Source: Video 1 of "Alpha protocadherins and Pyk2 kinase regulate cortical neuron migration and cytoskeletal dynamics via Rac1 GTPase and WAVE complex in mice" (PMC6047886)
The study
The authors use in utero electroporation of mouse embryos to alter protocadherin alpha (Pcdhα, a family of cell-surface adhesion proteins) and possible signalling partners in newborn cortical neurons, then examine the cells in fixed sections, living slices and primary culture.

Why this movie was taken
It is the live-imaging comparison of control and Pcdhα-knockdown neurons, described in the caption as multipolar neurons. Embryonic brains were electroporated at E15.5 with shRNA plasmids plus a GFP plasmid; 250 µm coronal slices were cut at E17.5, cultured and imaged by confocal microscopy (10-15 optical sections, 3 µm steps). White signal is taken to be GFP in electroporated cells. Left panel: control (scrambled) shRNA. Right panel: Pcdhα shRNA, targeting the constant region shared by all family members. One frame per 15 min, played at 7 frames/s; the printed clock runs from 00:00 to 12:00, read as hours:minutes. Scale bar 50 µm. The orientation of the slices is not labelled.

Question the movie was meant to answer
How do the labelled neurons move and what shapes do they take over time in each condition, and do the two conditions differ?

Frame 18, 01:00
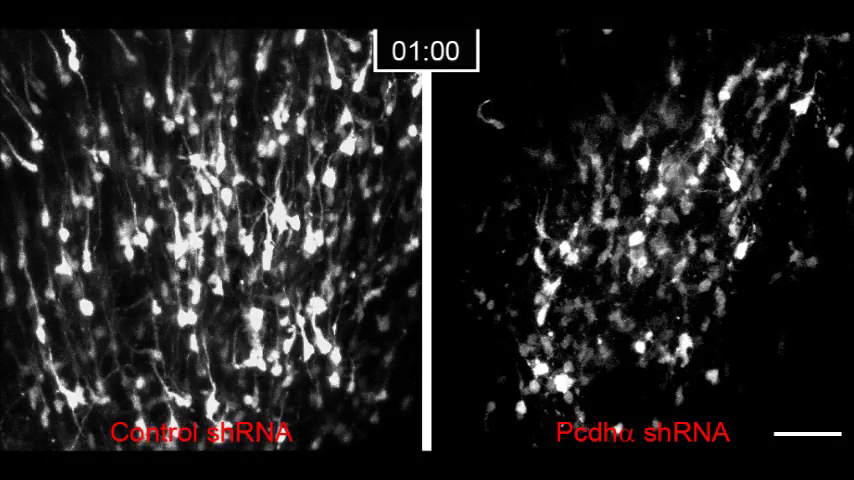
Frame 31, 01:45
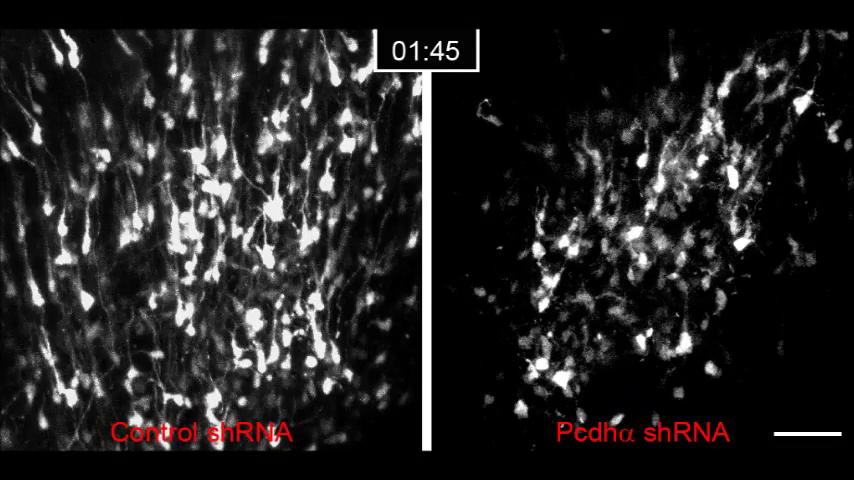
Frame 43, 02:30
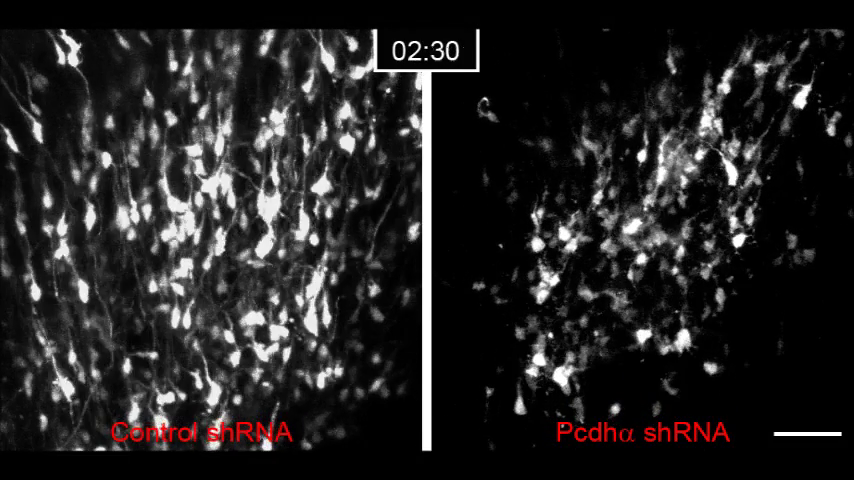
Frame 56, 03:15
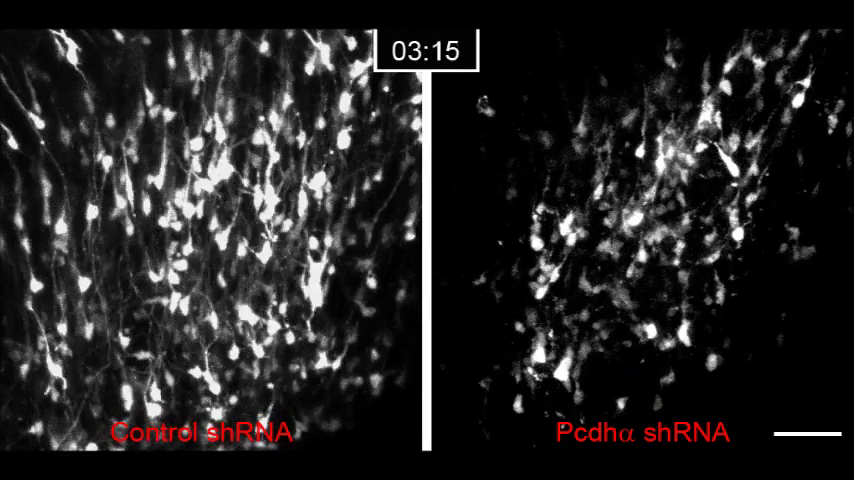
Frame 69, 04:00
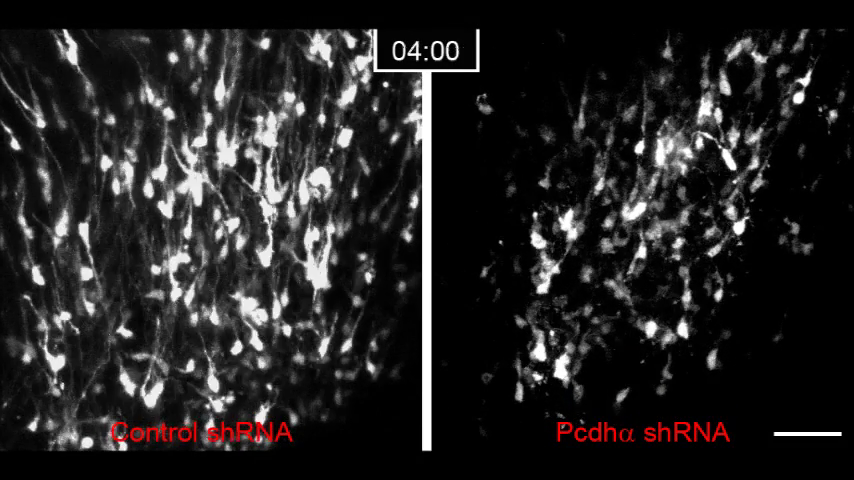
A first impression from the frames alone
Two control neurons stay linked for hours, and the lower one later moves toward the upper. Seen: from about 01:00 the lower soma's ascending process ends on or beside the branched neuron. When the branched neuron jumps sideways (06:45), thin processes still span the gap, now bent toward it or its trailing process. The lower soma then advances obliquely and the gap narrows (07:30-08:15). The notes treat them as separate cells. Inference: the follower may use the neighbour's soma or trailing process as its substrate, a neuron-to-neuron guidance pair rather than purely glia-guided climbing. Chance overlap in a projection is the main rival.

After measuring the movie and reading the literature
Apparent neuron pair is several overlapping cells
Two young neurons in a brain slice seem joined for hours, with the lower one moving toward the upper, but in this one example both "cells" are changing overlaps of several neurons in a flattened image, and moving cells across the slice do not head for the neighbour above them more than chance predicts.

The claim is that a deeper control neuron stays attached to a branched neuron above it for hours, then moves toward it after the upper cell jumps sideways, perhaps using it as a track. It rests on one pair in one slice. Whether the cells truly touch cannot be tested, because the movie is a flattened stack.

The picture is there. From about 01:00 the lower soma's process ends on or beside the branched mass, and thin processes still span the gap at 06:45, bent toward the displaced body. From 07:15 to 08:30 the lower body moves up and left and the gap narrows from 42 to 27 µm.

What fails is the idea of two cells. The upper mass separates into two bodies by 02:45 and three or more by 03:45, then merges again. At the jump, one body goes left beside a soma already there, while a spindle from the same mass climbs straight up. The lower body is also composite. Two lower somas with parallel processes stand side by side at 06:30; one time point later the lower mass is twice as wide and carries two processes. At 09:45 two bodies are clearly apart, with a dark gap that display dimming cannot explain. One stays near (260,220); the other slides along the oblique process, below the upper cell, toward a third soma. The oblique process therefore probably belonged to an overlapping second neuron. That identity is inferred.

The guidance reading gets no support from the field either. In 321 moving windows the angle between heading and nearest upper soma was 33.1°, against 31.8° shuffled. Restricting to the 100 movers with a bright bridge to an upper neighbour gave 25.4° against 25.2°; the test does detect simulated following. The lower cell's lean is within the local spread, with 4 of 13 neighbours leaning further left.

Against this account, the gap closed faster than in 92-94% of comparable pairs, a single process would rarely lie by a bright soma by chance (9%), and an arc from an upper cell reaches the lower soma as late as 10:45. Real contact is not excluded.

Video 2's control neuron advances without a labelled partner in line, but cannot test pairing. The source paper uses Video 1 only for migration speed. Erratic sideways multipolar movement is established, and 'piggyback' effects have been proposed in review.

Judgement: overlap of ordinarily migrating neurons, about 80%; guided following about 5-6%.

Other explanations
1. Real, lasting neurite contact without guidance: about 12%. For: the process repeatedly ends at the upper cell and an arc persists to 10:45. Against: no z information; crossing fibres cannot be assigned to a depth.

2. Neuron-to-neuron guidance: about 6%. For: bent processes and the gap falling from 42 to 27 µm, faster than in 92-94% of pairs. Against: no heading bias in 321 movers or in the 100 bridged movers; composite cells; one lower body stops and the other passes below toward a third soma.

3. Shared radial fibre or fascicle: included in the leading account; glia are unlabelled, so untested.

4. Sister cells or one cell with a long bridge: under 2%. Lower soma and upper mass are separate from 00:15; no division was seen.

5. Drift or display scaling alone: rejected. Drift is about 1 px/frame, and the 09:45 gap exceeds the dimming.

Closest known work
PMC7545535 (opened), the nearest: review of non-cell-autonomous radial migration. It raises 'piggyback' on adjacent migrating neurons as a possibility and covers Cajal-Retzius contact with leading processes (Nectin1). Same idea of neuron-neuron influence; no time-lapse of such a pair in the passages read. What would be new is one cortical neuron following another's trailing process, and this movie does not establish it.

PMC4231986 (opened): multipolar neurons move sideways, up and down with frequent turns. This accounts for the sideways shift without a partner.

PMC6243072 (opened): neurophilic migration of midbrain neurons along trigeminal axons; different region, cells and substrate.

PMC5472699 (opened): matched only through citing Namba 2014 on pioneering axons; that primary paper was not read.

PMC5055392 (abstract in search only): Cadherin-2-dependent neuron-to-neuron collective migration of hindbrain motor neurons.

No paper showing such cortical following was found in ten searches of the open literature.

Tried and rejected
Drift as the cause: about 1 px/frame, too small. Display dimming as the cause of the 09:45 split: rejected, since the gap falls to 56-75 between bodies at 250 or more. Heading against shuffled neighbours: no excess in all 321 movers or in bridged movers; windows are not fully independent (193 cells give 321) and the linker can break or swap at merges. Persistent upper neighbour as evidence of linkage: common, 15 of 22 long tracks. Gap closing: L is among the fastest 6-8% of pairs, against my account, though it rests on hand-placed upper positions and composite bodies. A fibre-orientation estimate was planned but the script stopped before it ran. Lower-mass area alone is not decisive, since it also reached 193 px at 02:30, and width was also 15 px at 06:00, when the two lower somas touched.

